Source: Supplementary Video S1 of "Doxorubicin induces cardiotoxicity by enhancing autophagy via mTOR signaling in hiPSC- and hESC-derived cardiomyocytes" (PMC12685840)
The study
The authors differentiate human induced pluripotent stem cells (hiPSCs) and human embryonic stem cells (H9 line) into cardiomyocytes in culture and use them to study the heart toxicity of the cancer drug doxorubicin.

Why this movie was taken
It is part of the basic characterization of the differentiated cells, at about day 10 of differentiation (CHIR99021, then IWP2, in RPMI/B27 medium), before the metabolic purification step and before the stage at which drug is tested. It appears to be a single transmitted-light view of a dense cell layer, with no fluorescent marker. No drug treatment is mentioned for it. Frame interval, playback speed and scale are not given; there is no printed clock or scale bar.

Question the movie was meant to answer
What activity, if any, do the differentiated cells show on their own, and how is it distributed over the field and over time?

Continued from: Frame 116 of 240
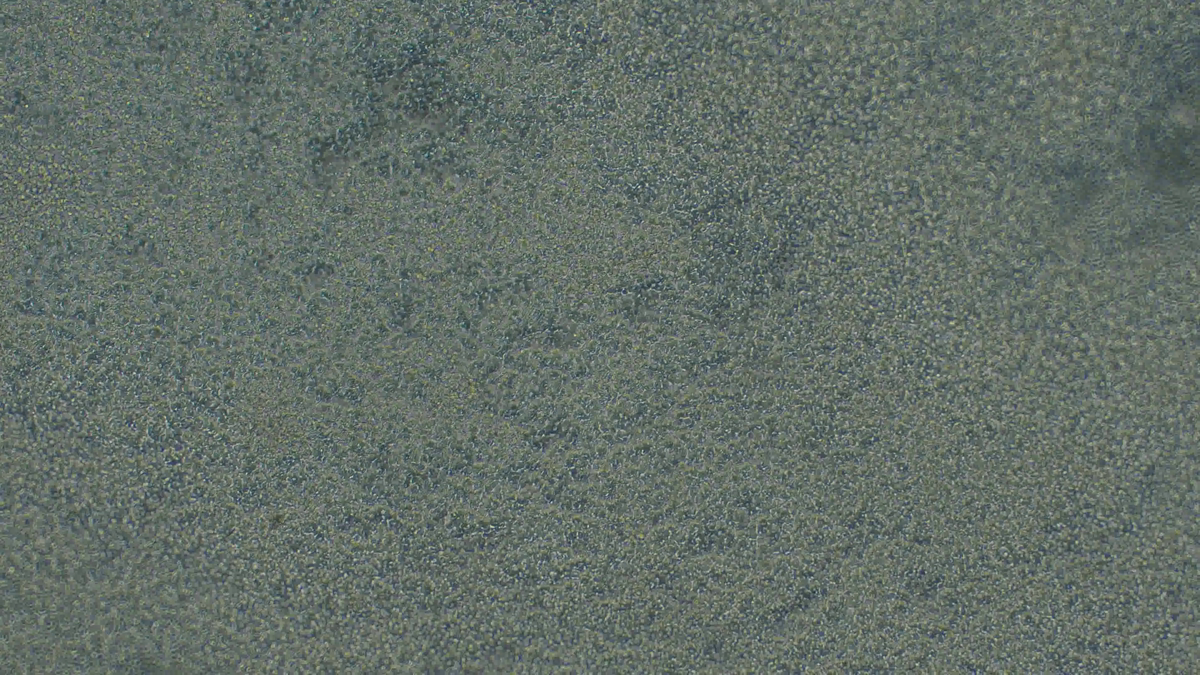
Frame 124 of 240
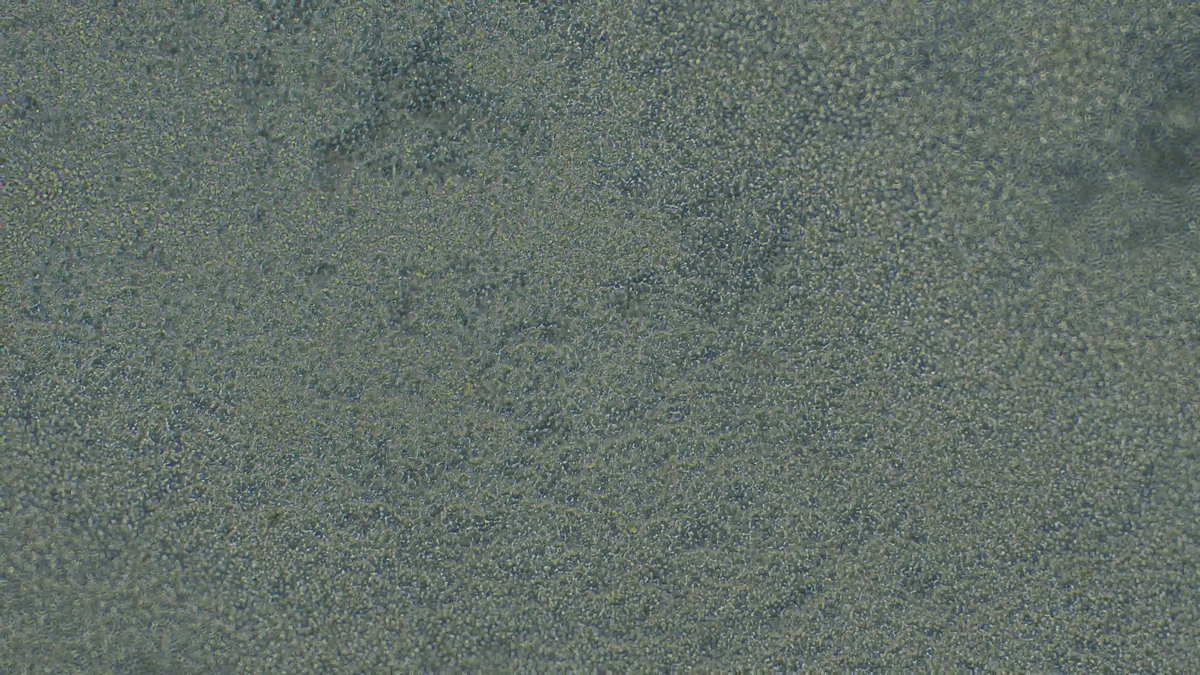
The fourth contraction sweeps from the upper left through the centre. Cells around the upper-left patch continue outward until about frame 119 and then reverse, and the central patch is pulled back toward them with increasing speed, reaching its farthest point at the end of the interval. The tissue between changes from stretched to compressed, while the tissue right of the central patch is now the part being stretched. The lower right has just begun to move and the upper right stays nearly fixed.

Successive contractions reach the centre about 38 frames apart, with variation no larger than the spacing of the distinct images. Such regularity suggests stable membrane and calcium cycling in the pacemaking cells. The delay from the upper-left patch to the centre is also unchanged, so the coupling that passes the beat along, probably through gap junctions, is working reliably. The stretch that precedes each region's shortening might help trigger it through stretch-sensitive channels, but nothing here tests that.

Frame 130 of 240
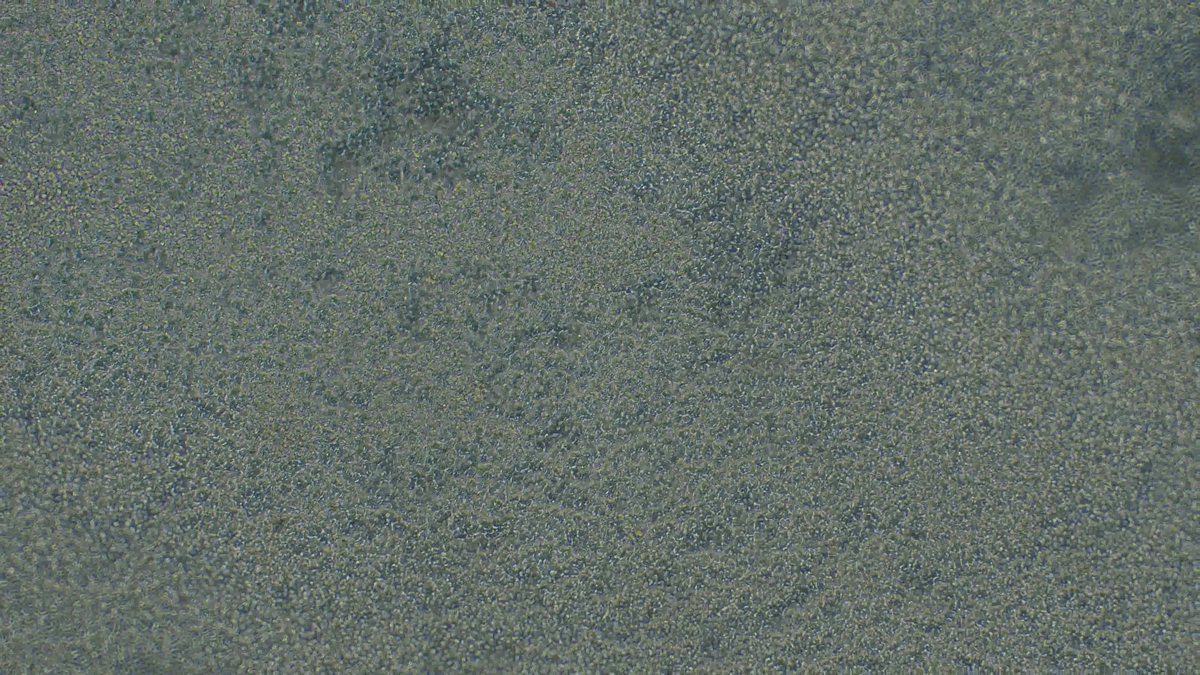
The fourth contraction passes to the lower right while the left side relaxes. Cells around the upper-left patch are carried inward and downward, and the central patch travels even farther the same way. The lower middle follows by less, and the lower right is first drawn toward the upper left, until about frame 128, and then turns. At the far left the inward movement is over and the cells are already sliding back outward. Only the upper right stays nearly fixed.

Tissue right of the central patch, stretched a few frames ago, is now shorter than its resting size. Elastic recoil alone should only bring it back to rest in such well-damped tissue, so muscle there is probably contracting, later than the muscle on the left. The preserved order over four beats, with no skipped or weakened contraction, suggests that pacing and cell coupling are stable.

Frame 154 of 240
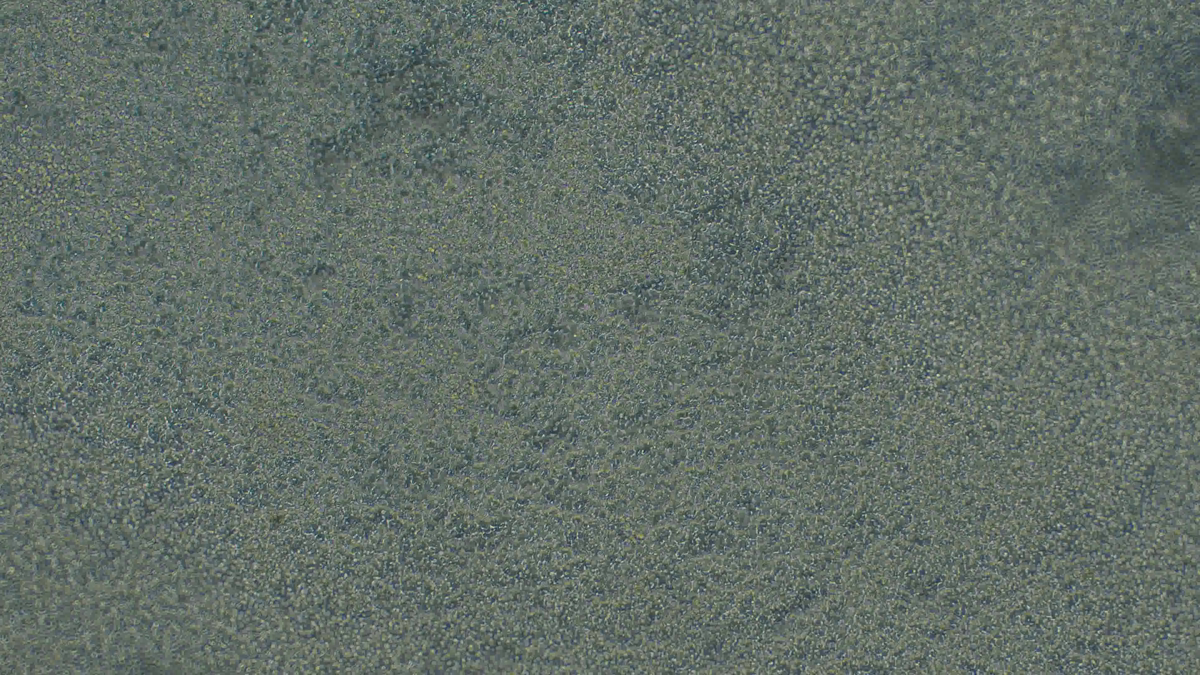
The sheet finishes its fourth beat, rests, and starts a fifth. Recoil spreads in the same direction as contraction: the left side slips back outward first, the central patch moves on toward the lower right before it returns, and the lower right settles last. By about frame 143 the sheet is almost still, and it remains so for several frames.

Because the tissue settles into a real pause, the cells seem to relax before the next activation, with no sign of one contraction fusing into the next. During that pause, pacemaker currents and calcium leaking from stores may bring some cells back to threshold.

From about frame 149 the far-left cells are drawn outward, then those around the upper-left patch, while the central patch moves little. The onset comes about 38 frames after the last, so pacing remains steady. The fifth contraction has already started on the left; it should reach the centre next.

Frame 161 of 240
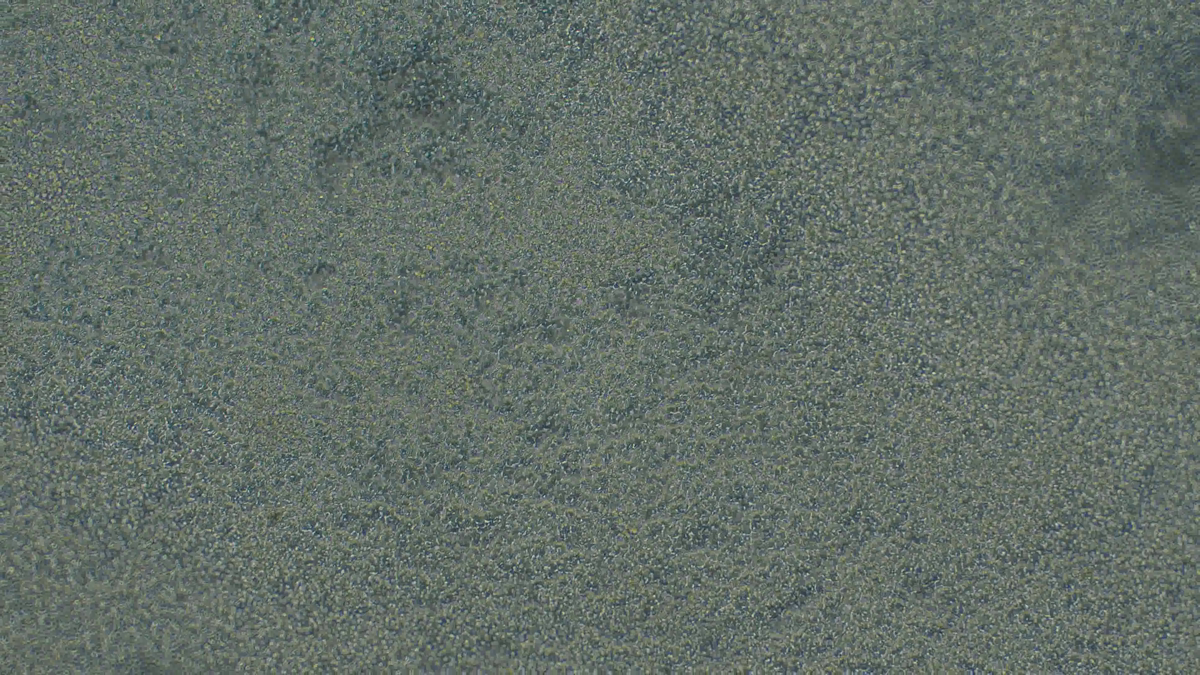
The fifth contraction crosses from the upper left to the centre. Cells around the upper-left patch reach their outward limit at about frame 158 and reverse; the central patch is pulled toward them and slightly upward, and reaches its limit at about frame 162. The lower right has only begun to move and the upper right is fixed. The rhythm holds at about 38 frames per beat, with no obvious weakening.

The delay between the patches is about an eighth of the cycle. That is long, but it does not argue against conduction in cells this young. In human embryonic stem cell-derived monolayers, conduction was about 35 mm/s at day 18 and rose to 120 mm/s by day 28 (PMC5339708), and parts of the early embryonic heart conduct at 0.5 to 1.3 cm/s (PMC5715694). Sparse gap junctions, weak sodium current and admixed non-muscle cells could all slow the spread here. Time and scale are unknown, so no speed can be given, and slow force build-up may add to the delay.

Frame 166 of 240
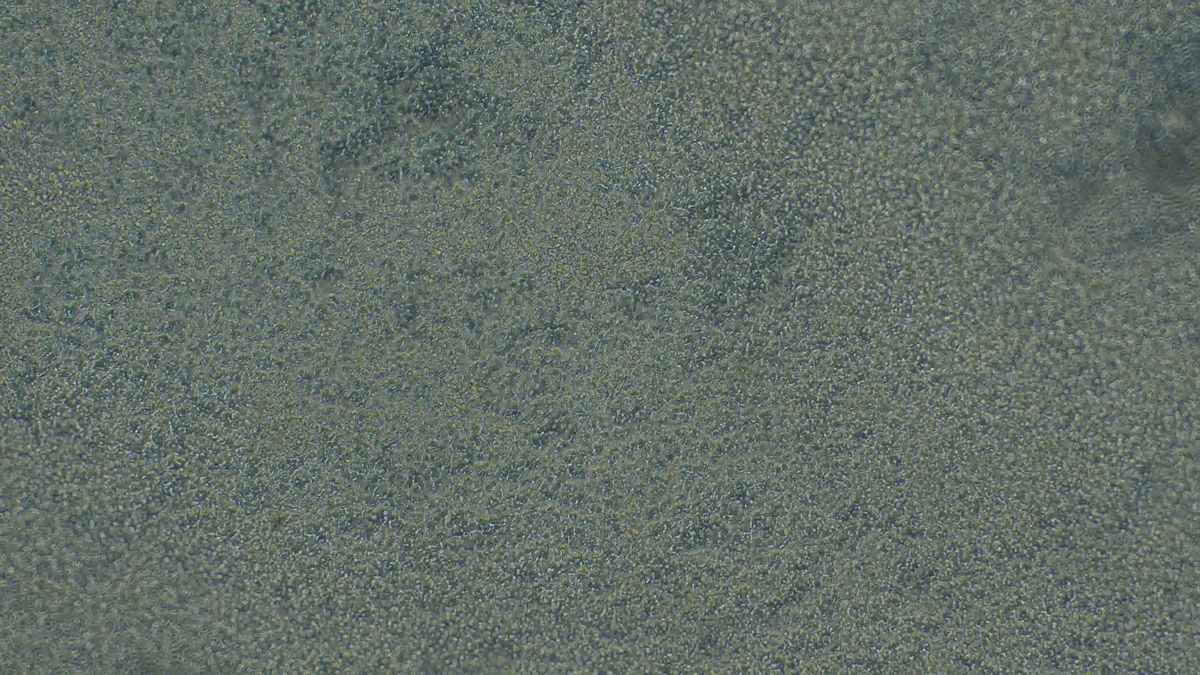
The fifth contraction leaves the centre for the lower right. Cells around the upper-left patch are carried inward and downward past their resting position, the central patch reverses and follows by slightly less, and the lower right is pulled toward the upper left. At the far left the inward movement has already ended. Cells low on the left move down as much as inward, as in the third beat, and the upper right stays fixed.

Passive recoil in such well-damped tissue should not overshoot. The overshoot is better explained by muscle farther along the path, which contracts later and drags the relaxing left side after it. It therefore supports sequential activation and not merely a longer contraction near the centre.

The order of movement may not copy the electrical order exactly: in another hiPSC cardiomyocyte sheet, excitation crossed in one direction while contraction began at several sites (PMC7511828). Here, however, movement advances smoothly in one direction, so the two orders probably agree.

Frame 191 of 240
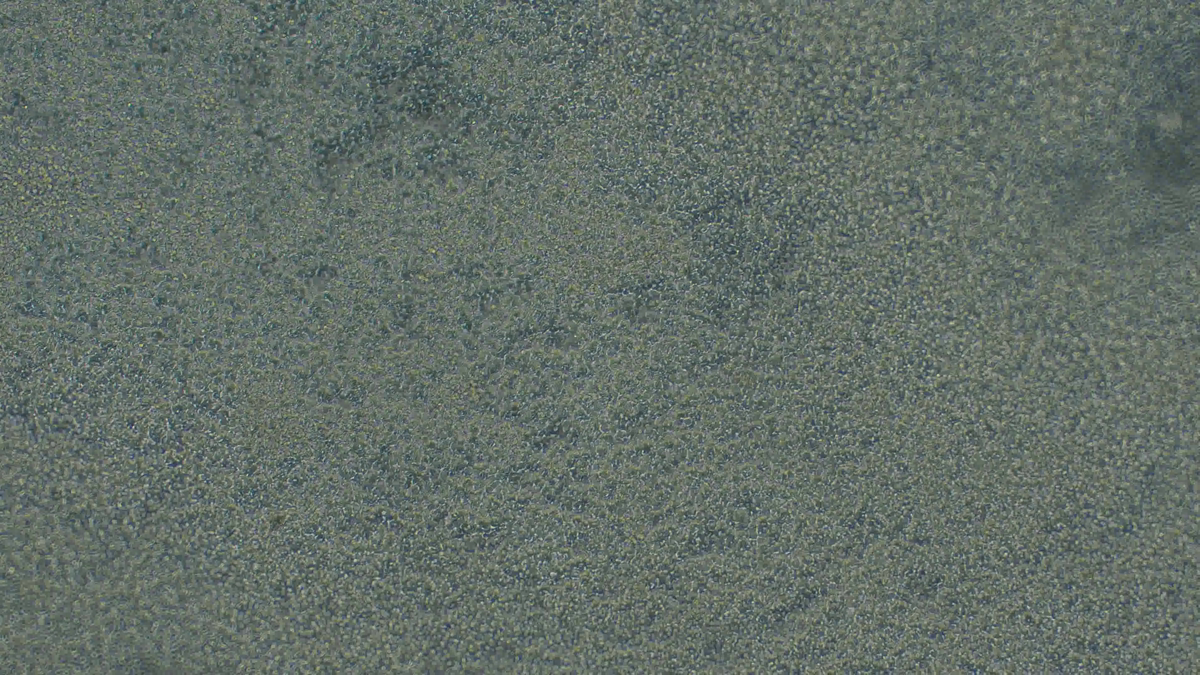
The sheet relaxes from its fifth beat, pauses, and begins a sixth. The left side recoils outward first; the central patch and then the lower right each move on toward the lower right before sliding back. The sheet is almost still by about frame 182. From about frame 187 the far-left cells are drawn outward and are near their limit at the end, the upper-left patch has followed part of the way, and the centre has hardly moved.

The onset again comes about 38 frames after the last. The left-to-lower-right order has held over five beats with the same delays. Independently paced groups would be expected to slip out of phase, so the contractile cells are probably driven by one rhythm shared through gap junctions, although stretch could also help keep neighbours in step. The early recoil of the upper-left cells confirms that the contraction had carried them past their resting position.

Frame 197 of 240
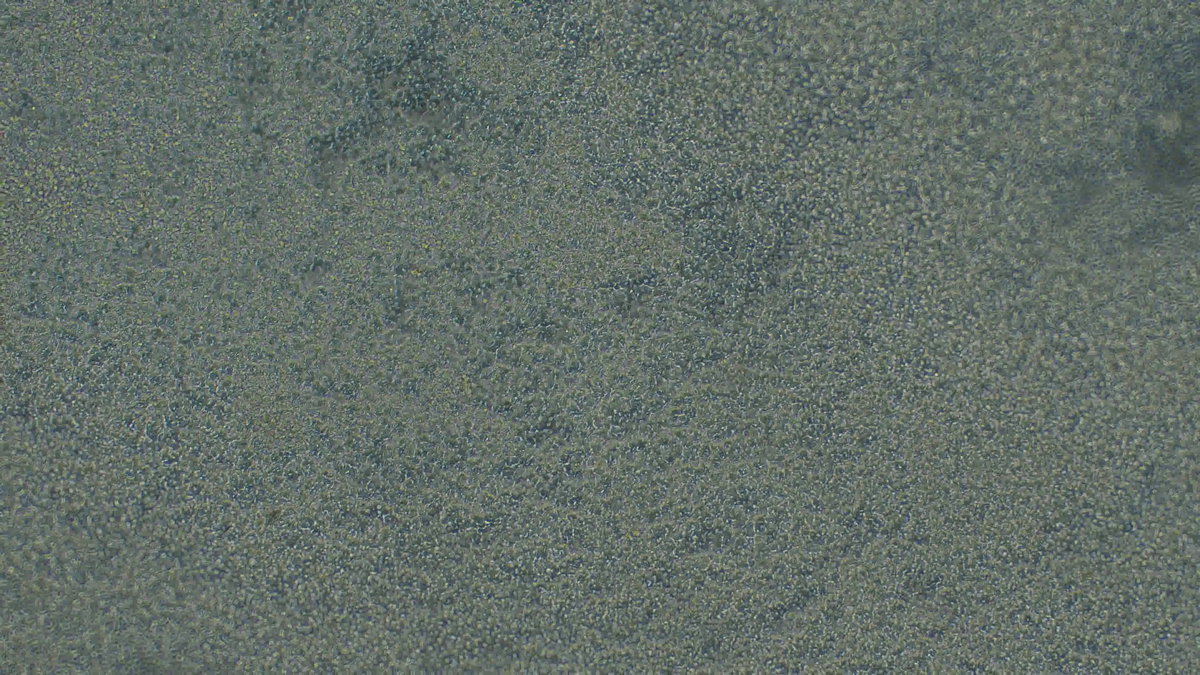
The sixth contraction is caught partway across the sheet. The far-left tissue is already moving back inward. Cells around the upper-left patch are drawn strongly outward until about frame 196 and have just reversed, while the central patch is still being pulled toward them and speeds up to the end. The lower right has scarcely started and the upper right is still.

The front between contracting and relaxed tissue can therefore be placed between the two patches: tissue at the left is shortened, while tissue at and beyond the central patch is stretched. Measured between the two patches, the sheet lengthens and then comes back, and has not yet shortened overall. Relaxed cells ahead of the front are probably being pulled by those with raised calcium behind it. The contraction comes about 38 frames after the last, so the rhythm, probably set by one pacemaker, is intact. The shortening should next pass through the centre.

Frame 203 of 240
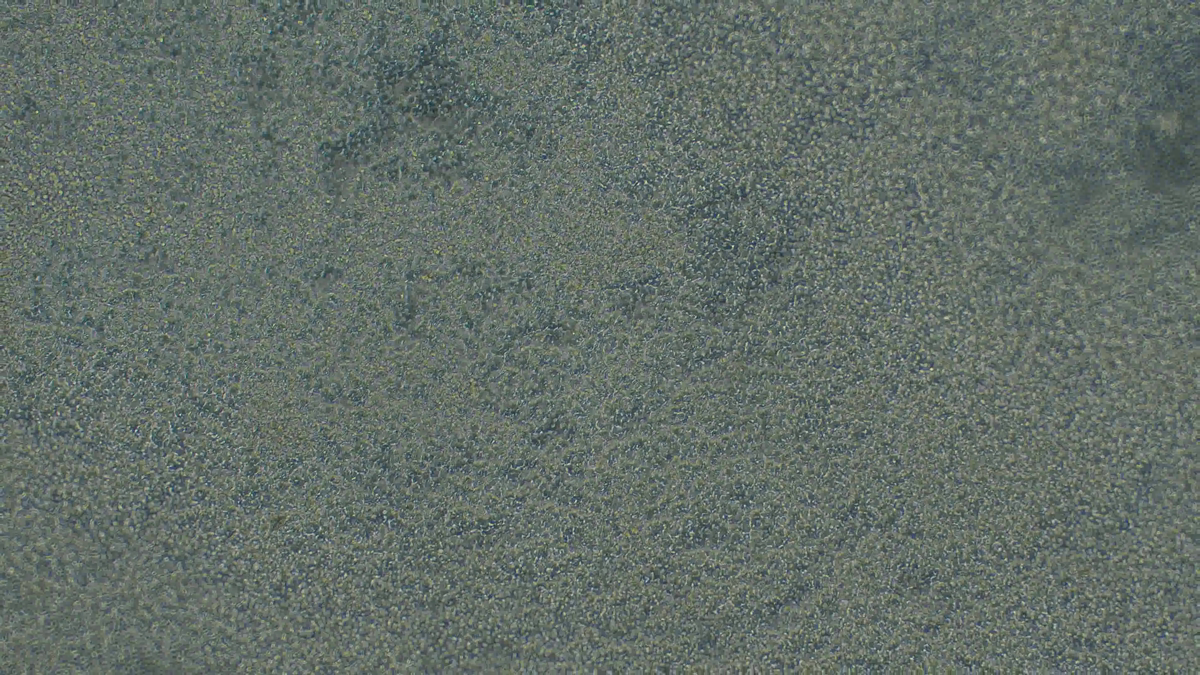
The sixth contraction goes through the centre and on toward the lower right. Cells around the upper-left patch move inward and downward in one long sweep. The central patch is first pulled farther toward them, until about frame 200, and then reverses, and the lower right is drawn toward the upper left almost to the end of the interval. The upper right stays nearly fixed.

The tissue between the patches goes from slightly stretched to strongly shortened, and the far left from shortened to slightly lengthened. Cells near the centre are therefore probably at high calcium while those at the far left have begun to clear it.

The sequence has now followed all six contractions, and the largest excursion of the central patch differs by only a few per cent between them, with no alternation of strong and weak beats. Calcium release and reuptake therefore probably stay balanced from beat to beat, although motion is only an indirect measure.

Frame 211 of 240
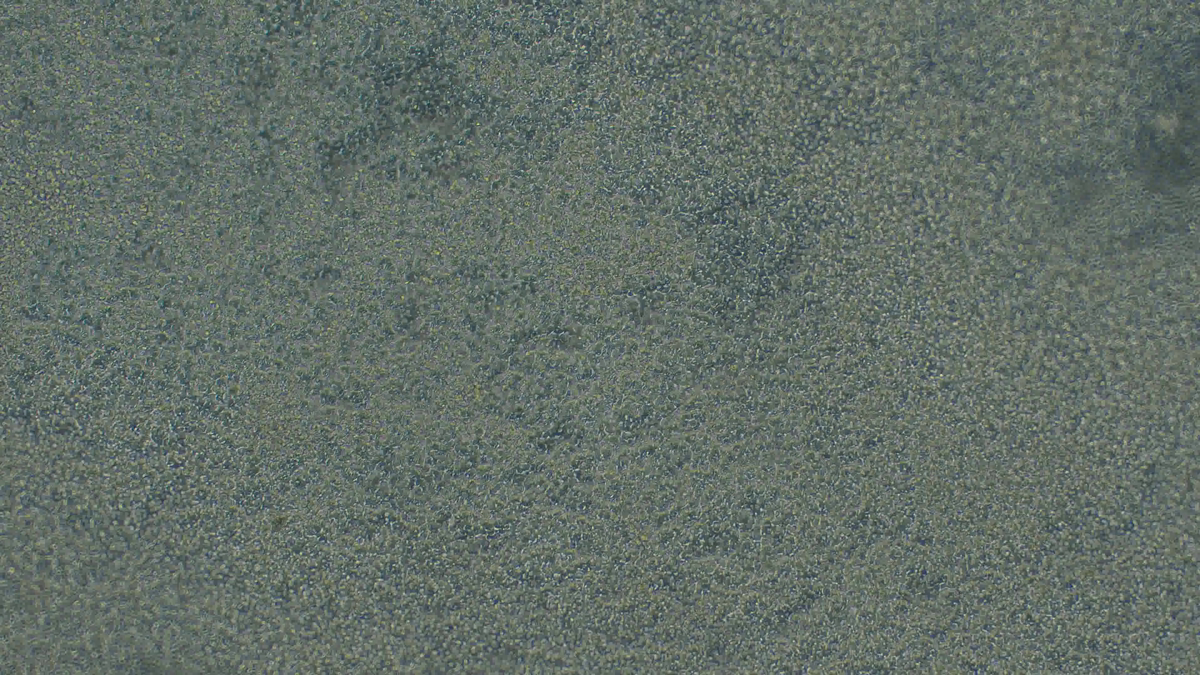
The sheet relaxes from its sixth beat from left to right. The far-left cells slide back outward throughout the interval. Those around the upper-left patch finish their inward movement at about frame 206 and then recoil outward. The central patch is carried toward the lower right, past its resting position, and is only just starting to return, while the lower right turns and follows it. The upper right stays fixed.

The tissue between the patches lengthens again as the tissue beyond the central patch becomes the shortened part. Relaxation therefore follows the contraction across the sheet, probably as SERCA and Na⁺/Ca²⁺ exchange lower calcium in each region in turn. The movement at the centre is larger than the left-hand recoil, but this does not mean the centre relaxes first: the centre is being pulled by muscle that contracts after it. Its relaxation and a rest should follow.

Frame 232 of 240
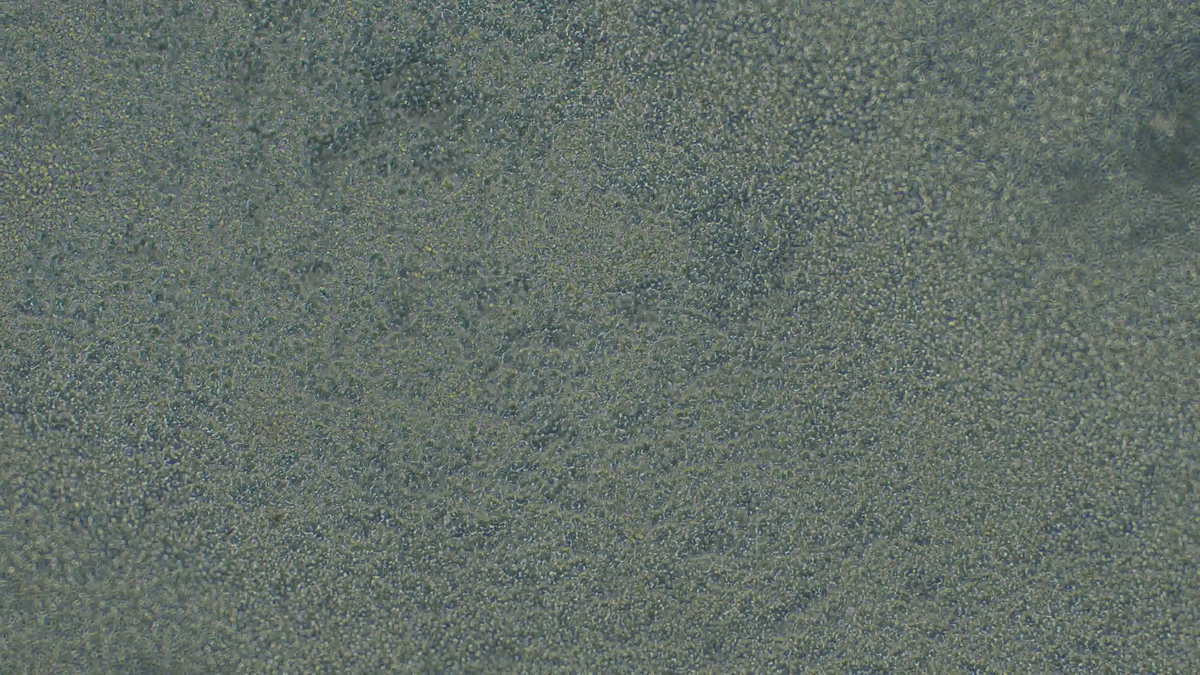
The sheet completes its sixth relaxation, rests, and begins a seventh beat. The central patch and the lower right slide back to their resting positions early in the interval, the left side having little left to recover, and the sheet is almost still from about frame 219 to 225. From about frame 226 the far-left cells are drawn outward; they reach their limit at about frame 230 and are turning back by the end. The upper-left patch follows with a large outward and upward movement, the centre has just begun, and the upper right stays fixed.

The pause probably lets calcium stores refill while pacemaker current brings some cells back to threshold. Movement after such a rest, starting again at the far left, is fresh activation and not delayed recoil. The onset keeps the spacing of about 38 frames, so spontaneous pacing remains steady. The seventh contraction is already under way on the left and should reach the centre next.

